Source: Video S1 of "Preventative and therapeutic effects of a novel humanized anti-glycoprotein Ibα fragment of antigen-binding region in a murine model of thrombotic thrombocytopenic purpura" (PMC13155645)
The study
The authors test CA1001, a humanized antibody Fab fragment against the platelet receptor glycoprotein Ibα, which binds von Willebrand factor (VWF). They use mice, mainly Adamts-13 null mice, which lack the protease that cuts newly released VWF, as a model of thrombotic thrombocytopenic purpura.

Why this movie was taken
It belongs to the intravital microscopy experiment. Mice received fluorescein-labelled donor platelets (bright signal, shown in grey). An exposed venule was treated with calcium ionophore A23187 to activate the endothelium, with or without intravenous CA1001 (1.0 mg/kg). The paper calls the vessels mesenteric in some places and cremaster in others, and gives the mice as Adamts-13 null or C57BL/6. Nothing in the file says whether this mouse got CA1001 or vehicle. Single panel; the printed clock runs from about -15 s to 4 min 35 s, roughly 1 s per distinct frame; zero is probably ionophore application, but this is not stated. Scale bar 20 µm.

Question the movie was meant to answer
Do labelled platelets attach to the vessel wall after ionophore, when, where, and how does blood flow behave?

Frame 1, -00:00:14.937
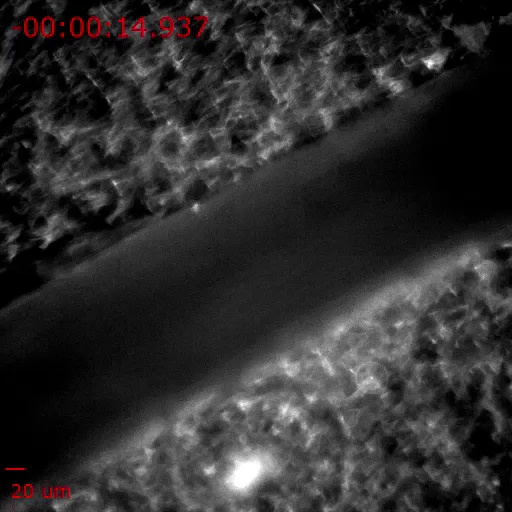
This is a venule roughly 180 µm wide, whose endothelium separates flowing blood from a mesh of surrounding tissue, probably fat and connective tissue given the dark, rounded, cell-sized spaces. Resting endothelial cells keep von Willebrand factor (VWF) packed in Weibel-Palade bodies, and their surface does not normally hold platelets. A23187 lets calcium into these cells, which in other work makes them release VWF as very long multimers anchored to the wall. Flow stretches the multimers and exposes A1 domains, which platelets catch through glycoprotein Ibα. ADAMTS-13 normally cuts the multimers and sheds the platelets, so in a null mouse the strings should last longer. CA1001 is meant to block the catch itself, but whether this animal received it is unknown.

About 15 s before clock zero, the wall looks nearly quiescent: one small bright spot, probably a platelet, sits at the upper wall, and no strings or clumps line either side of the lumen. The lumen holds only a faint, smooth haze, as expected if fast-moving platelets blur during the exposure, though scattered tissue light could add to it, and one frame cannot show flow. The bright mesh and the intense spot lie outside the vessel, so they are probably autofluorescence or stray label rather than thrombus. They set the background against which adhesion must be judged.

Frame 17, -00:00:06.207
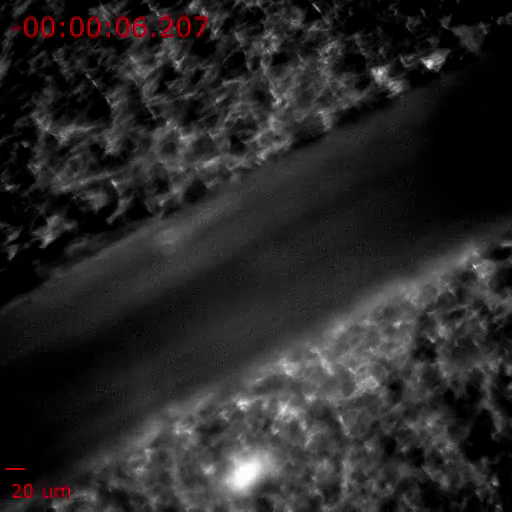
The venule keeps flowing, and labelled platelets or small clumps touch or pass near its wall without staying. Several bright bodies appear on or just inside the upper wall: a soft ring in the lumen at about -13 s, a short streak hugging the wall at about -10 s, another ring at about -8 s and now a faint one with a streak. None is still in place in the next sampled view, so these are passing or briefly slowed cells rather than growing deposits. The rings, tens of µm wide, are far larger than a platelet and are probably out-of-focus cells. Faint streaks along the vessel axis fit ongoing flow, but the sampling is too coarse to give its speed or direction.

The small bright spot at the upper wall has gone by the next distinct view, within about a second, so it was probably a platelet held only briefly. Such short contacts could reflect weak GPIbα–VWF bonds or chance passage along the wall, and say nothing yet about CA1001.

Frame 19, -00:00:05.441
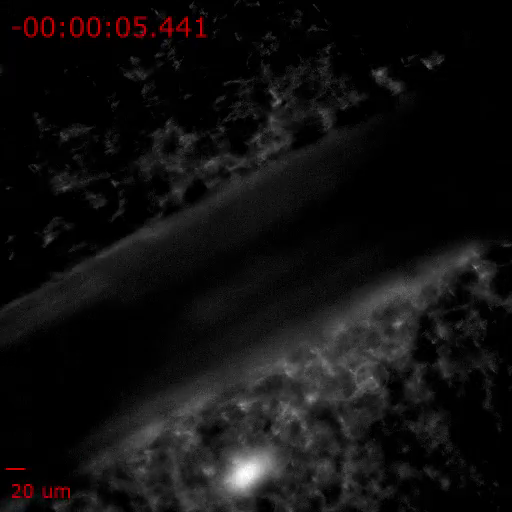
The venule shows no new platelet adhesion in this interval of under a second. The faint ring near the upper wall has gone, so that labelled cell or clump moved on, and a dim lengthwise smear in mid-lumen probably marks other labelled cells carried by flow.

Tissue and lumen dim together in a single step, which points to a change in light or display level, perhaps as the operator prepared to apply ionophore. Neither loss of platelets nor halted flow would darken the surrounding tissue at the same instant.

What remains in the lumen is strongest in soft bands along both walls. Red cells are known to push platelets outward in flowing blood, so these bands could be fast, blurred platelets near the endothelium, though light scattered from the tissue could also contribute. They are smooth, without the fixed points or strings expected of VWF-tethered platelets. Much of the earlier haze and tissue mesh was probably background light, so later brightness should be compared with this darker baseline.

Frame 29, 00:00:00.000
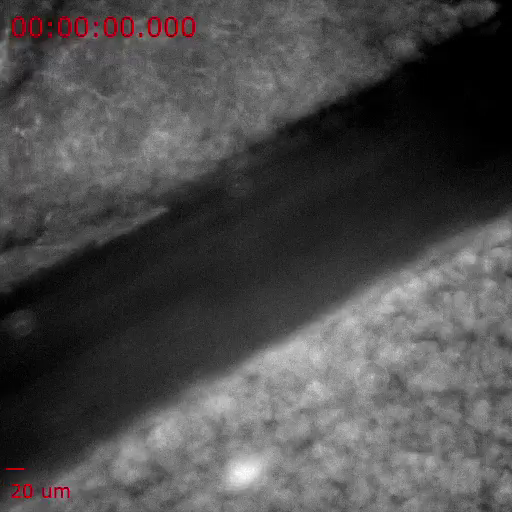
At least one labelled cell or small clump now lingers at the venule wall before clock zero, where earlier ones only passed. It creeps roughly 20 µm along the upper wall in about 3 s, much slower than cells carried in free flow. That fits rolling on short-lived bonds, probably GPIbα–VWF or P-selectin on endothelium irritated by surgical exposure, though a leukocyte carrying platelets could do the same. Another body smears along this wall near -2 s and is gone within a second, so blood still flows.

At zero the tissue brightens and the walls shift together, probably refocusing or fluid arriving with ionophore, rather than an endothelial response. Faint rings remain in the lumen, but no growing deposit. The band along the upper wall vanishes, weakening the idea that it was marginated platelets. The intense spot stayed put while the tissue shifted, so it may be an optical artefact rather than the autofluorescence or stray label suggested earlier.

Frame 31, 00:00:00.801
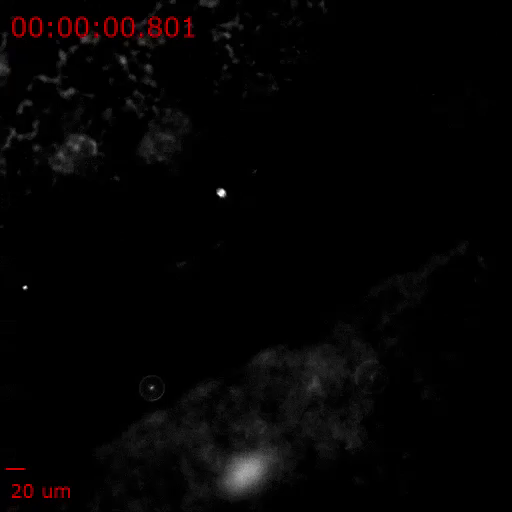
The platelets have had too little time to respond to ionophore: calcium must enter the endothelium, Weibel-Palade bodies must fuse and VWF must unfurl, which in other work takes seconds to minutes. The abrupt loss of lumen haze and tissue glow in 0.8 s is therefore probably a change of focus, exposure or display level, not an endothelial reaction or a loss of platelets.

Against this darker background, labelled cells stand out as compact points: one about 10 µm across in the lumen near the upper wall, probably a small clump or a bright blurred cell, and a smaller one farther along that side. Their sharpness suggests slow movement or a shorter exposure, but one view cannot show adhesion. A new ring with a sharp core, just inside the lower wall and absent at zero, is probably an out-of-focus labelled cell. No string or growing deposit lines either wall.

The ring over the lower tissue and the intense spot both hold their positions, so these two are probably optical artefacts, unlike the rings that come and go in the lumen.

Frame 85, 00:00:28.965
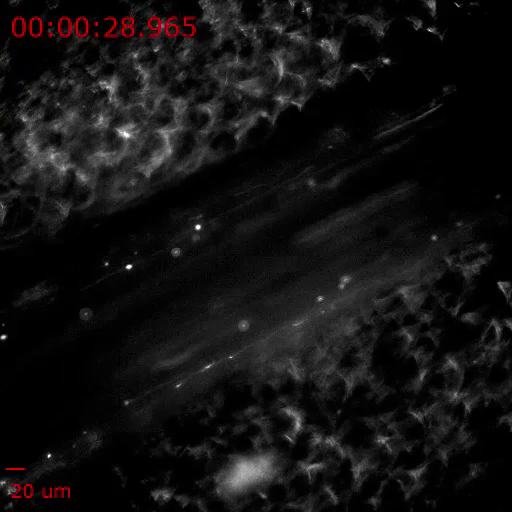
The venule wall has begun catching platelets, and a few already hold while most still slide or let go. From about 3–5 s after clock zero, labelled cells and small clumps gather along the upper wall; one small body there stays from about 4 to 20 s, creeping only some 11 µm, and a brighter one stays from about 11 to 23 s. Around them, elongated bright patches along both walls change place in every view, so they are probably the blurred paths of sliding platelets or clumps rather than stable thrombus. From about 22 s, small bodies also stand along the lower wall. Now a thin, beaded line about 200 µm long lies along the lower wall. This fits platelets on flow-stretched VWF, though VWF is unlabelled and platelets strung along the wall could look similar. If ionophore went on at zero, the timing suits rapid Weibel-Palade release, but sharpening focus blurs the true onset.

Lengthwise streaks in mid-lumen show that blood still flows. CA1001 status remains unknown, since brief attachments alone do not reveal partial GPIbα blockade.

The platelet lines suggest a lumen nearer 130 µm wide than my earlier 180 µm.

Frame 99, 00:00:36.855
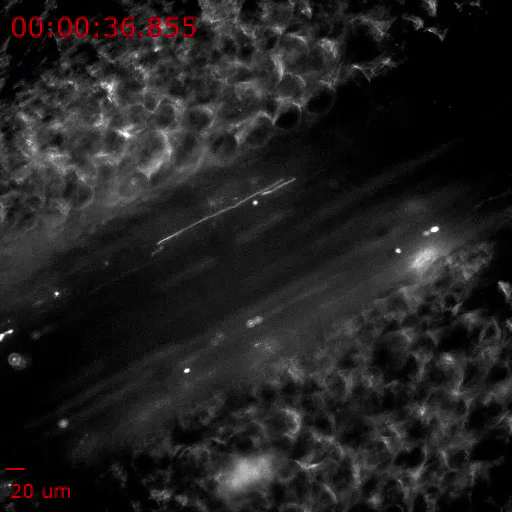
Platelets on the treated venule wall now range from firmly held to sliding, showing real but mostly short-lived adhesion. Two small labelled bodies near the lower wall stay almost in place for about 5 s, one creeping only some 6 µm. Along the upper wall, what looks like one platelet or small clump advances at roughly 10 to 25 µm/s. This fits GPIbα translocating over VWF, with bonds breaking and re-forming, though P-selectin could contribute.

A larger, blurred body enters beside the lower wall at about 31 s and brakes: it covers some 125 µm in its first 0.8 s, still moves at about 70–120 µm/s over the next 2 s, and has slowed to roughly 10 µm/s by 36–37 s, after some 400 µm in all. Such progressive slowing suggests that it gains bonds to the wall as it goes. It is probably an out-of-focus platelet aggregate, or a leukocyte carrying platelets. These movements probably give the flow direction, and lengthwise streaks show that the lumen remains open.

The beaded line I favoured as platelets on VWF vanished within 1.6 s. Like the new thin lines on the upper wall, it may be the blurred path of fast or pausing platelets.

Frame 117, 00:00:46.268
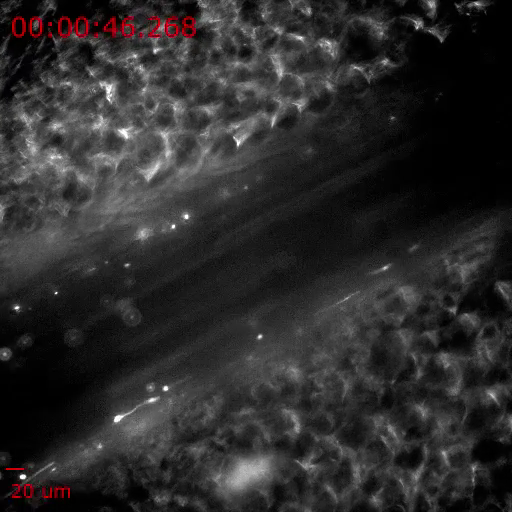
The endothelium now holds a few platelets firmly, while most others slide on or let go. On the upper wall, one small labelled body stays in essentially the same spot throughout these 9 s, as it has since about 29 s, and a fainter one probably does too, despite continuing flow. More join them from about 43 s. Such holds fit a shift from GPIbα–VWF tethering toward firmer integrin bonds, or a dense local patch of VWF, though neither is labelled.

The lower wall catches a row of platelets or small clumps at 40–43 s, but most have gone by 45 s, so capture has not become stable thrombus growth.

Several lumen lines share a similar kink, suggesting moving cells traced while the vessel or flow wobbled. The current thread joining two bright bodies, about 45 µm long, could be a VWF-linked pair or one platelet pausing twice. New rings in the lumen are probably out-of-focus labelled cells slowed on the wall above or below.

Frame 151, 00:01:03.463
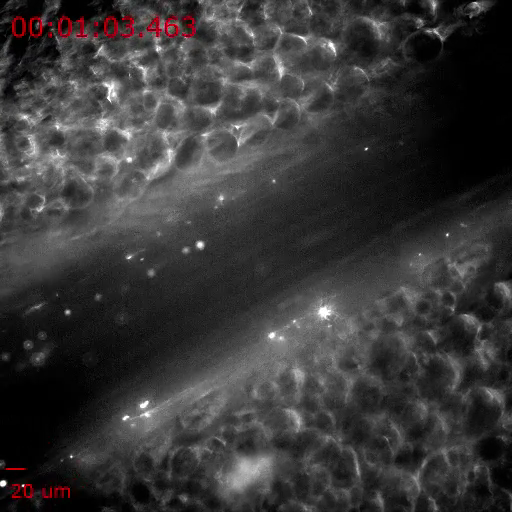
The endothelium now lets larger clumps creep along it while keeping a few small platelets for tens of seconds. On the lower wall, small clumps gather by 49–52 s; some slide downstream at about 10 µm/s, one stays within a few µm from 50 to 53 s, and most have gone by 58–59 s. From about 61 s a new, brighter clump creeps downstream along this wall at roughly 7 µm/s, and another follows upstream of it. They now lie near sites where earlier clumps stopped, but they are moving through, so the match does not show lasting patches of VWF. Slow sliding of this kind fits GPIbα–VWF bonds breaking and re-forming, with P-selectin possible.

On the upper wall, a pair of small bodies holds until about 52 s, then goes. Another has kept the same site since about 29 s, and a larger one over the lumen stays from about 40 to 60 s, creeping less than 20 µm. Integrin bonds or dense GPIbα–VWF tethering could explain this, or the sites are refilled quickly.

A line some 250 µm long along the lower wall at 60 s is gone by 63 s. It is more likely a fast cell's blurred path than a lasting VWF string. Platelet capture continues, but no occlusive thrombus is forming.

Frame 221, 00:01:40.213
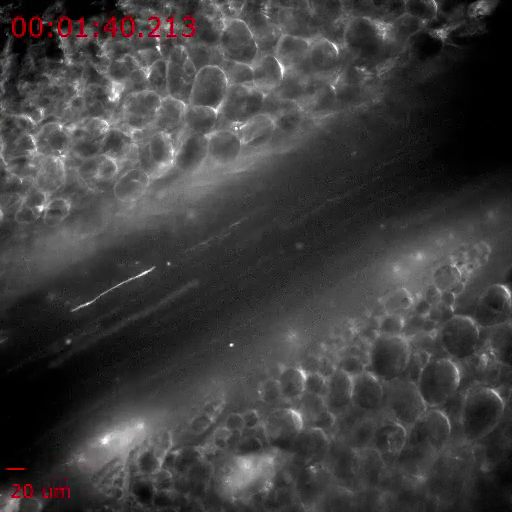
The venule now carries large labelled aggregates along its lower wall, where they slow, gather and are released. One bright clump has sat nearly still there since about 63 s. A hazy mass slides in from upstream at about 67 s and slows to roughly 20 µm/s by 70 s; if it is the same body, it then stalls beside that clump. The combined mass stays until about 76 s, then moves off, and by 77 s a row of separate bright clumps lies roughly 100 µm or more downstream, creeping only a few µm until about 82 s. This suggests that flow broke a loose aggregate from its tethers and that its pieces caught again. A second row of clumps comes and goes between about 85 and 90 s. From about 92 s another hazy mass slides in at about 11 µm/s, in the direction inferred earlier for flow. All this suits platelet clumps, or leukocytes carrying platelets, rolling or sliding on VWF or P-selectin, perhaps shed from upstream wall.

Small platelets are fewer, but some still hold for about 10–15 s, creeping slowly downstream. A slight focus shift could hide others.

Long lines change position in every view, so they are probably paths of moving cells, showing that flow persists without occlusion.

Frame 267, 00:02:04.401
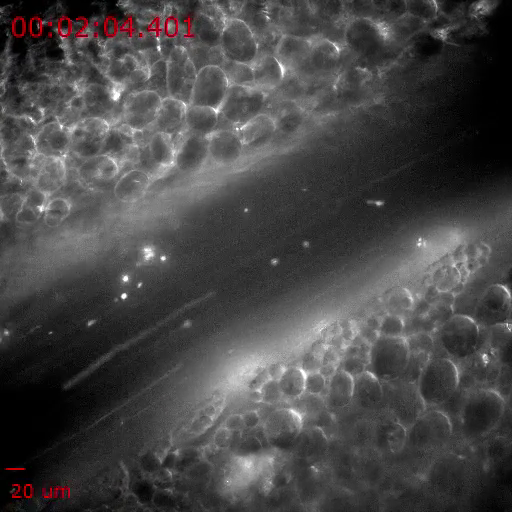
The venule now meets platelets as groups and larger clumps, yet still keeps few of them for long. Along the lower wall, hazy masses keep creeping downstream at roughly 8 to 11 µm/s until about 112 s. One then covers about 100 µm in some 2 s and lodges: from about 116 to 124 s its defocused glow creeps at only about 3 µm/s, while another glow farther downstream slides at about 10 µm/s from 117 s. This supports slow rolling or stalling, probably of platelet aggregates lying out of focus or leukocytes carrying platelets.

Around 120 s, large, irregular, drawn-out bodies enter near the upper wall. Within 0.8 s bright clumps stand some 75 µm downstream; the largest stays within about 5 µm for 3 s, then slips about 15 µm as smaller points appear around it. A loose aggregate may be coming apart as its VWF links give way, or different platelets may be arriving.

One small body in the upper half of the vessel holds longer, creeping some 15 µm between about 105 and 124 s before it is lost. Long streaks show that blood still flows, so shedding or washout keeps pace with capture and no occlusive thrombus forms.

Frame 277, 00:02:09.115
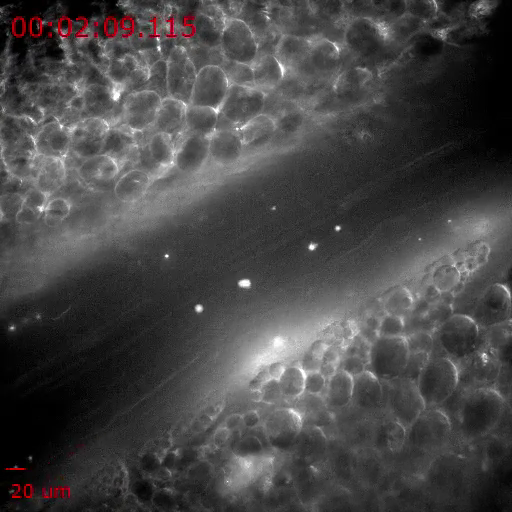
The endothelium now stops several platelets and small clumps at once, though these holds are only seconds old. They lie over the lumen yet stay nearly still, so they are probably on the near or far wall. Of the loose group present at 124 s, the largest clump leaves within 0.8 s and most others follow, but one small platelet or clump stays throughout, creeping about 4 µm. A brighter body creeps some 6 µm in 4 s and another about 8 µm in 3 s, both slowing; a larger clump arrives within the last second or so. Such braking suggests GPIbα–VWF translocation passing into integrin-stabilised attachment, or slowing on dense VWF, neither labelled.

A streak about 320 µm long, if one cell's path in one frame, implies flow above roughly 400 µm/s. The lumen is therefore open, with adhesion under real flow. Along the lower wall, the lodged, out-of-focus mass brightens and creeps downstream at about 5 µm/s, moving faster in the last second, while a second glow farther along slides at about 10 µm/s. Both look like aggregates whose hold on the wall turns over under flow.

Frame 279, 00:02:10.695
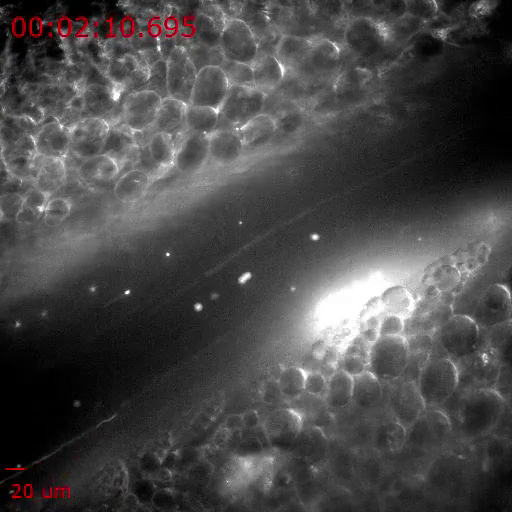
Platelet capture now spreads over the venule wall, while a much larger labelled mass slips along beside it. This is probably the mass that had been lodged on the lower wall for over 10 s: it lurches about 70–85 µm downstream in 0.8 s, as if a set of tethers gave way, then slows to some 25 µm/s in the last 0.8 s. It becomes bright enough to light the neighbouring fat cells, so its apparent length of 100 µm or more exaggerates its true size. A denser part coming into view or focus could add to the brightening. It is probably a platelet aggregate, perhaps shed from upstream wall, and it is moving far below free-flow speed.

Of the cells stopped earlier, two small ones hardly move, one creeps about 10 µm and another has left. The larger clump turns to align with the vessel and settles, as expected when flow swings a body around its attachment. One new platelet has a 25 µm tail on its upstream side, suggesting it was caught during the exposure, probably by GPIbα–VWF. Long streaks show that flow persists, so nothing is occluded.

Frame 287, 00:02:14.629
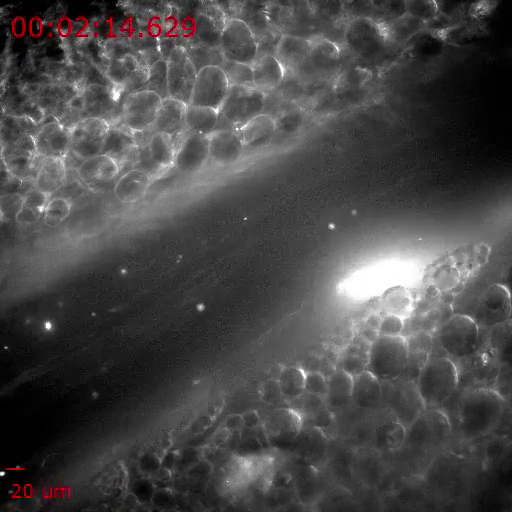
The large labelled mass brakes rather than washing away. It creeps about 30 µm downstream along the lower wall in 3.9 s, near 8 µm/s and down from the earlier 25 µm/s. Such slowing suggests more bonds to the wall, probably GPIbα–VWF or P-selectin if this is a platelet aggregate, though it could be entering slower flow beside the wall. Its glow narrows and develops a tapered upstream end, as if drawn out by flow, but a focus change could contribute.

Most smaller attachments fail. The large clump I said had settled is gone within 1.6 s, leaving only a dimmer body briefly near its site. The platelet with the upstream tail holds for about 2–3 s, then disappears. One body shifts only about 2 µm; another slides some 20 µm, accelerating, so its bonds are probably turning over faster than they stabilise.

A brief streak about 250 µm long bends past the mass, probably a fast cell's path, showing that the lumen stays open around it.

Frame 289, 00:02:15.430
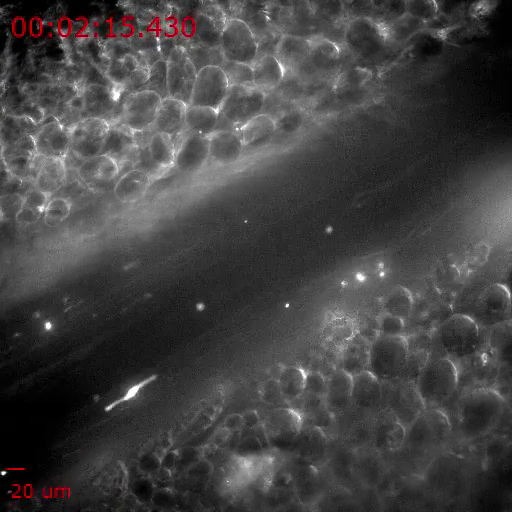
The large labelled mass loses its hold within 0.8 s, so the braking I read as growing attachment did not mature into firm adhesion. The fat cells beside it dim at once, and a broad, defocused glow strengthens farther along the same wall. If that glow is the same mass, it was carried some 170 µm, averaging about 200 µm/s against the earlier 8 µm/s, which suggests its last load-bearing bonds failed together. Breakup or another arriving aggregate could also explain it.

Four small bodies now lie within its former outline, spanning about 45 µm. They are probably platelets torn from the mass and still tethered, or wall-bound platelets its glare had hidden.

Elsewhere, two small bodies stay put and another creeps about 4 µm, so the loss is local. A new 65 µm spindle aligned with the vessel could be a clump that paused during the exposure, or platelets stretched on VWF. No occlusion has formed.

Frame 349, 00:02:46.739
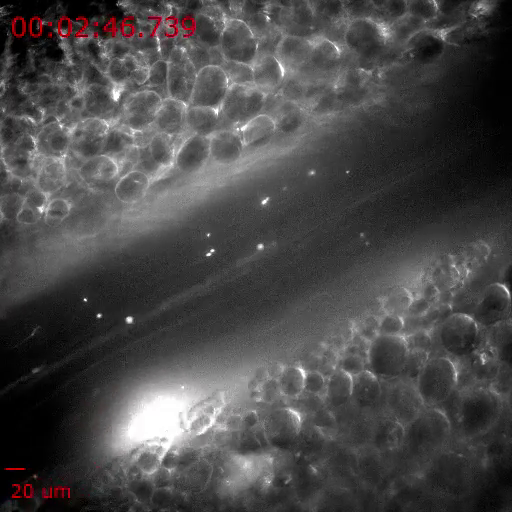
The lower venule wall now carries a second large labelled mass, probably a platelet aggregate, which has slid in from upstream. Its dim glow is present by about 151 s, then advances at roughly 6 µm/s, rising to about 12 µm/s in the last 5 s. Such slow motion fits many GPIbα–VWF bonds breaking and re-forming, though P-selectin could contribute. It brightens until it lights the neighbouring fat cells; platelets may be joining it, but a denser part coming into view or focus could do the same. Repeated arrivals suggest that upstream wall is shedding aggregates.

Small platelets still turn over. The four bodies left at the first mass's site and the spindle are gone by 141 s, so the spindle was probably a briefly paused clump. One body over the lumen, in place since about 125 s, holds until about 143 s, some 18 s with only about 10 µm of creep, which suggests firmer integrin bonds or dense VWF; another stays from about 154 to 158 s. Groups at 151 and 157 s have largely gone by 162 s, and new points now dot the vessel. Long streaks show flow persists past the mass.

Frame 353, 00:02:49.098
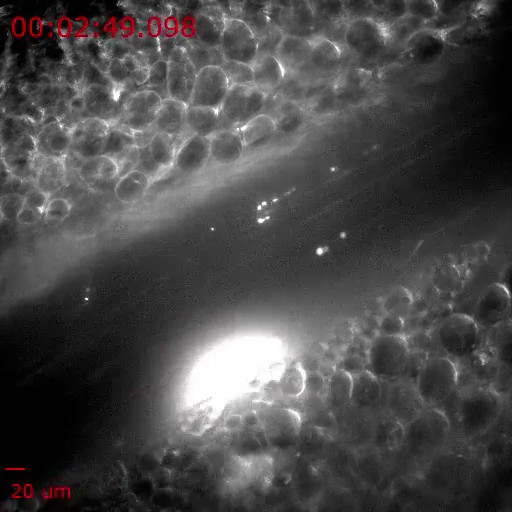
The second large labelled mass, probably a platelet aggregate, stretches along the lower wall and then slips. Over the first 1.6 s its downstream end advances at about 55 µm/s while its upstream end lags at roughly 8 to 17 µm/s, so its bright outline nearly doubles, from about 70 to 130 µm. The rear then catches up, jumping some 50 µm in 0.8 s. This suggests that flow pulled a deformable, VWF-linked clump against rear tethers that finally gave way, though glare exaggerates its size and a longer body coming into focus could mimic stretching. It also makes recruitment of new platelets less necessary to explain the earlier brightening.

Elsewhere, capture and loss continue side by side. In the upper half, one or two bodies become a cluster of about five points, with a short beaded line trailing downstream, perhaps platelets on VWF. Two small bodies hold throughout, while a pair slides about 17 µm, streaks and is gone. Faint lengthwise streaks show that flow persists.

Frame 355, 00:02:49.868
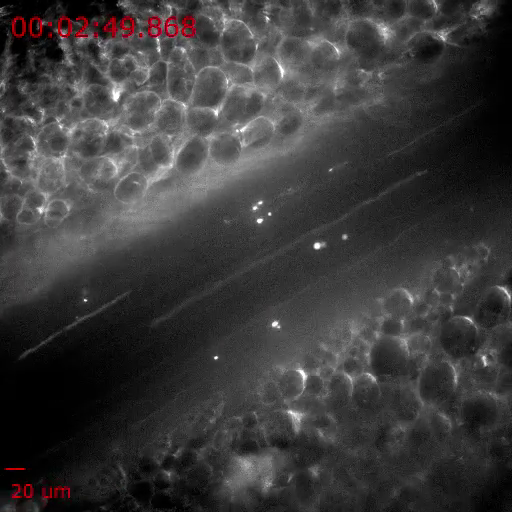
The venule wall loses its grip on the second large labelled mass, which vanishes within 0.8 s just after it stretched and slipped. Flow has probably swept it from view, which would need at least about 200 µm/s; sudden breakup is also possible. Either fits overloaded GPIbα–VWF tethers failing together, as suggested for the first mass. The neighbouring fat cells darken at once, so their glow was its scattered light.

Two small bodies about 70 µm apart now lie at the mass's former site and the edge of its glare. They may be platelets pulled from it and still tethered, or wall-bound cells the glare had hidden.

Elsewhere, four points of the upper cluster and several other small bodies hold or shift only a few µm. The beaded line beside the cluster has largely faded, weakening my platelets-on-VWF reading. A new streak about 320 µm long, if one cell's path, implies flow above roughly 400 µm/s, so local adhesion persists in an open lumen.

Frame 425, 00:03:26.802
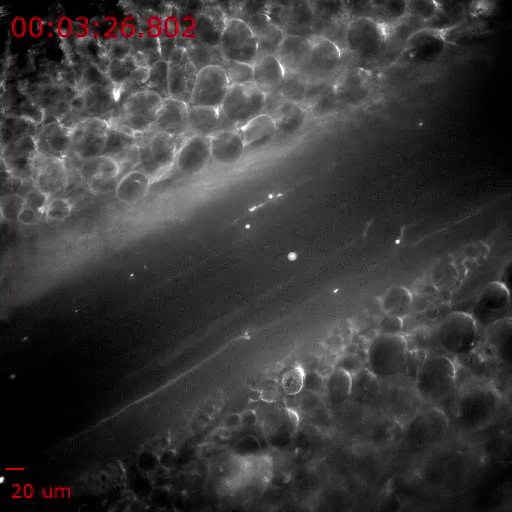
A third large mass passes along the lower venule wall, then that traffic thins and small platelets settle for longer. From about 173 to 175 s the mass slides some 45 µm at roughly 17 µm/s, lighting the fat cells; by 176 s its glow lies about 140 µm farther along and dims to a diffuse haze that lingers to about 184 s. If this is one aggregate, weak VWF tethers probably gave way together, as suggested for the first two, though breakup is possible.

The upper cluster is gone by 176 s. A large, bright round body over the lumen, probably a platelet clump or labelled leukocyte, holds from 177 to 187 s apart from one slip of about 25 µm. From 185–196 s several small bodies then stop and are still there: one near the upper wall creeps less than 1 µm/s over 21 s, and one near the lower wall creeps only about 7 µm in 11 s. This suggests integrin-stabilised attachment or dense VWF.

Now a beaded row lies near the former upper cluster, perhaps platelets recaptured on local VWF. Nearer the lower wall, a streak about 230 µm long ends at a bright point on its downstream side, consistent with a fast platelet stopping mid-exposure. Flow persists without occlusion.

